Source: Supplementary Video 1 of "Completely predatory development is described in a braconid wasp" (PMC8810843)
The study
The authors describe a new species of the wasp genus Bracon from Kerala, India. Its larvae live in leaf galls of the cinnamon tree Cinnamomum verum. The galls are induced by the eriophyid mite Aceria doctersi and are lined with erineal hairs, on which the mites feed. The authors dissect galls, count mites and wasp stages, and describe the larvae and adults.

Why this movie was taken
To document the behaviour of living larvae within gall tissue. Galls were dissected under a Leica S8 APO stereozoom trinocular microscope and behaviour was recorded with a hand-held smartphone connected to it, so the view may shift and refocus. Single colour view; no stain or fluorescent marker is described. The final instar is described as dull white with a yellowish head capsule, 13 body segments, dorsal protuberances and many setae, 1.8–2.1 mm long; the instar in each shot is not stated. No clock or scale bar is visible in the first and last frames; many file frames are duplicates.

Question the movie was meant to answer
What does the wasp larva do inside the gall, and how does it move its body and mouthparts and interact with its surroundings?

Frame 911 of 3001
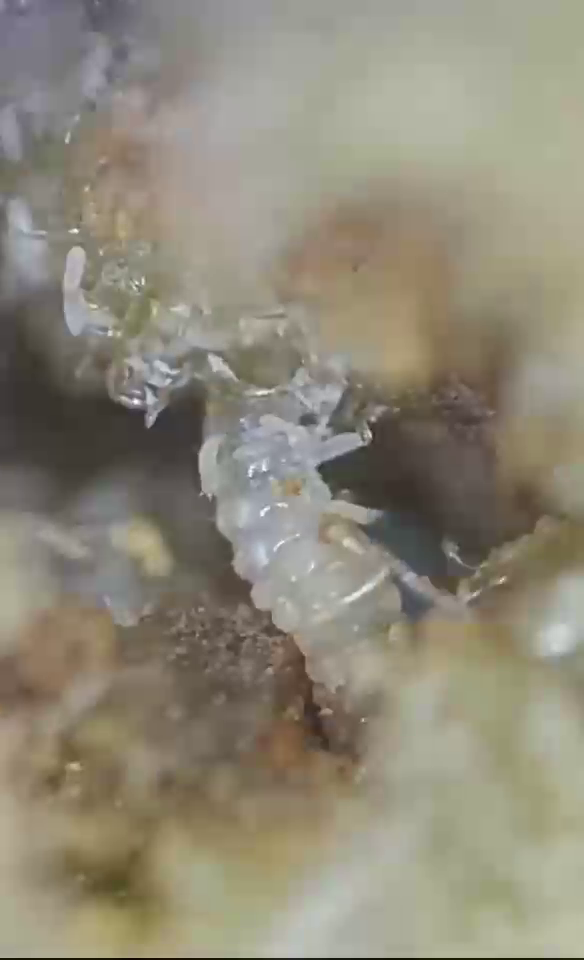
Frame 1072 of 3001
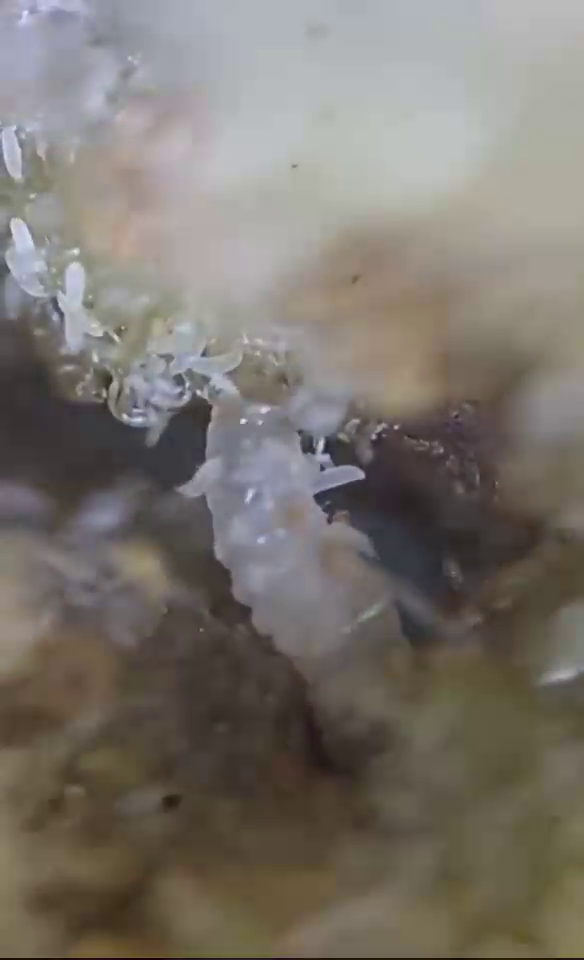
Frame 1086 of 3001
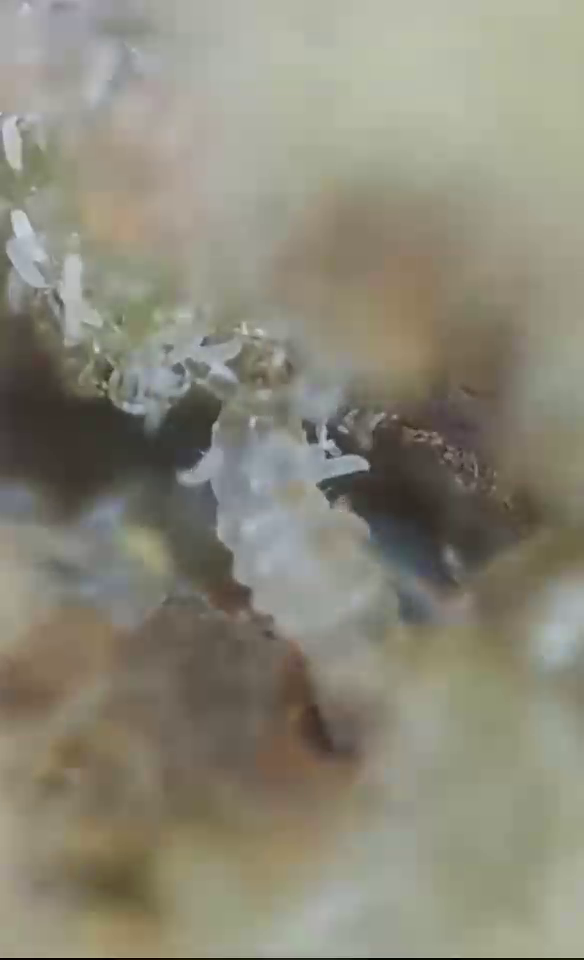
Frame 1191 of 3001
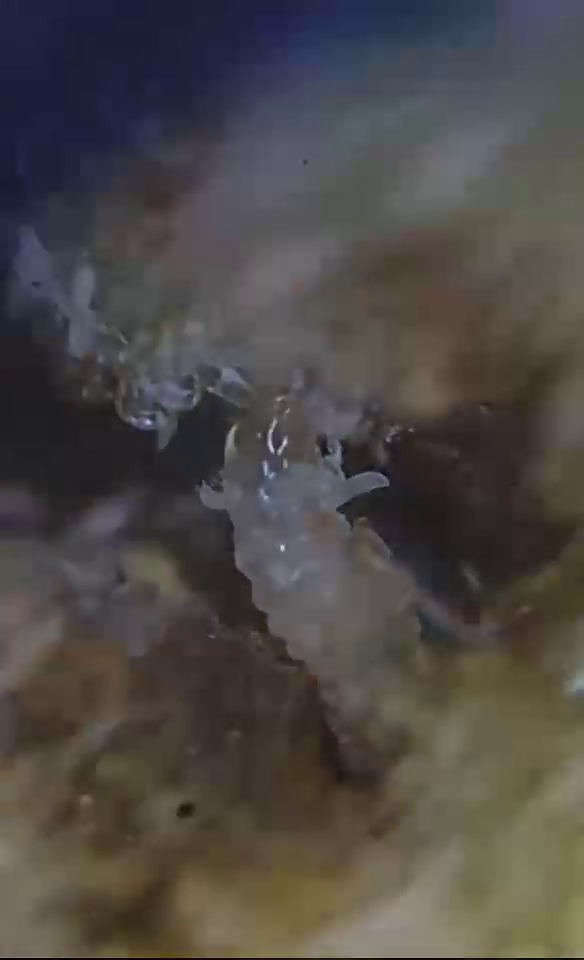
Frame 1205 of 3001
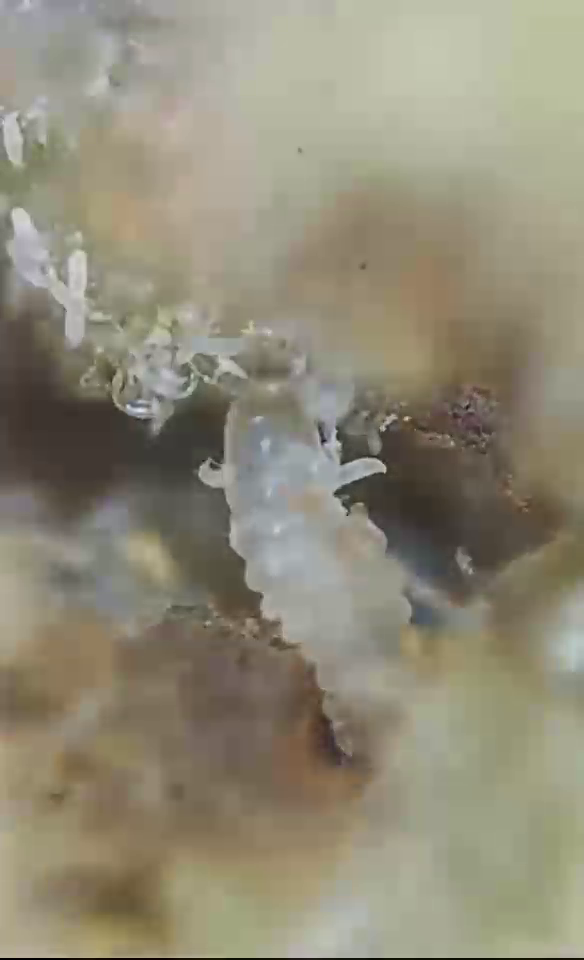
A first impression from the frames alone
Probable live mites ride on their own predator for most of the second view without being attacked. Frames: a slender body on each flank stays fixed at one end and repeatedly hooks, curls and straightens while the segment beneath barely changes; the hooked one bears fine projections at its free end. The larva handles bodies on the wall but never visibly turns on these. Inference: the flank may lie outside the mouthparts' reach, or mites on the larva may lack a cue that triggers biting. They could gain a refuge or transport, but they might equally be stuck to moist cuticle.

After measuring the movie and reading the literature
Live gall mite clings to its feeding predator
While a wasp larva eats gall mites, at least one other live mite stays fastened by one end to the skin just behind its head, bending and curling for most of the film with no bite seen; whether it is hiding, hitching a ride or simply stuck was not tested.

What cannot be said comes first. Nothing here tests whether the larva spares its riders. No bite on a rider appears in 60 evenly spaced frames, but the jaws are hidden or blurred in more than half of them and never reach a rider. Survival, choice and benefit are untested, and this is one film, probably of one larva, with no clock.

What is seen is good. A Bracon larva lives in a gall packed with the mites that it eats. On its left side, behind the head, a slender body is discernible in 60 of 60 frames from 913 to 3001. It lies on the flank, lifts off, stands out with fine projections at its tip, then curls until the tip nears its base. Its direction swings by 80-90 degrees in 22 usable frames. Over the same stretch a line between two marks on the larva varies by only 6 degrees, so the larva's turning does not explain it. A second mark failed as control in the first four frames, before the main curl. The fixed end tapers and the thick free end bears the projections. This fits a mite held by its tail with its legs free.

The right body is present in 59 of 60 frames but is stiff and bows only slowly. It goes against the reader's claim of repeated curling on both flanks. It is probably a mite, possibly a plant hair. In the first view an attached body arches while the larva holds another pale body in its jaws close by.

Accidental pick-up or sticking is the likeliest cause: the larva also carries debris. Against pure sticking, one body lower on the right is gone between frames 1051 and 1087. Transport would bring little, since the larva pupates where it feeds.

The text does not mention riders. All three panels of Fig. 2d-f show an unlabelled pale body on a larva's shoulder while it eats another mite; a mite is my inference.

Eriophyids are known to stand on their anal lobes and to be found on thrips, probably by accident (PMC5478656). One Aceria overwinters on a psyllid. What is left as new is the carrier: the mites' own specialist predator. My searches of open papers found no such report.

So this is known clinging behaviour on an unexpected carrier. I give the blind-spot refuge one in ten. Rider counts on many larvae, marked mites, and a rider offered to the jaws would decide.

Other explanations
1. Larval protuberance with setae: 0.04 for the left body, 0.12 for the right. The species has both, but the left body folds about a fixed base while the trunk line moves 6 deg.
2. Plant hair or debris: <0.03 left, 0.18 right. The right body is stiff and translucent, but tapers and slowly bows.
3. Dying or glued mite: part of the best explanation; cannot be separated from a healthy one here. Dead and moved passively: 0.04 for the left body.
4. Refuge on the predator: about 0.1. 0 of 60 frames show a bite, but no rider came within reach, so this is no test.
5. Missing bite cue: 0.05, untested for the same reason.
6. Transport: about 0.05. The larva pupates in the space that it occupies.

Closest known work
Nearest: PMC5478656 (opened by passages). Eriophyids stand erect on anal lobes and wave their legs; cereal mites were found attached to thrips, probably by accident, with no response to a vector. Same: posture and attachment to an insect. Left as new: the carrier is the mites' own specialist predator, filmed while feeding.
PMC8604871 (opened by passages): mites on legs, abdomens and wings of thrips, and by citation on bees, ants and spiders; transport judged accidental. Differs in carrier.
PMC4858688 (opened by passages): Aceria pallida overwinters on a psyllid. Same mite genus; plant-feeding carrier, benefit shown.
PMC8810843 (source, opened): same animals, riders not described.
PMC9316154, PMC4927123 (search abstracts only): mite-psyllid benefit; a related Bracon with mixed diet.
Searches for prey on its own predator gave nothing alike, in open papers only.

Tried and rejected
Amber-spot tracking in the first framing jumped to another patch by 1207 and was dropped. Left-body outline failed in 86 of 135 close-up frames. Frame 1123 in a check is a wrong region. Amber spot as rotation control fails in 1087-1105. Rejected: hooking as a focus or exposure effect, since it runs through sharp frames 1117-1183. Rejected: lack of bites as tolerance. Narrowed: 'each flank' to one strongly moving body; 'most of the second view' kept for presence, not for movement.

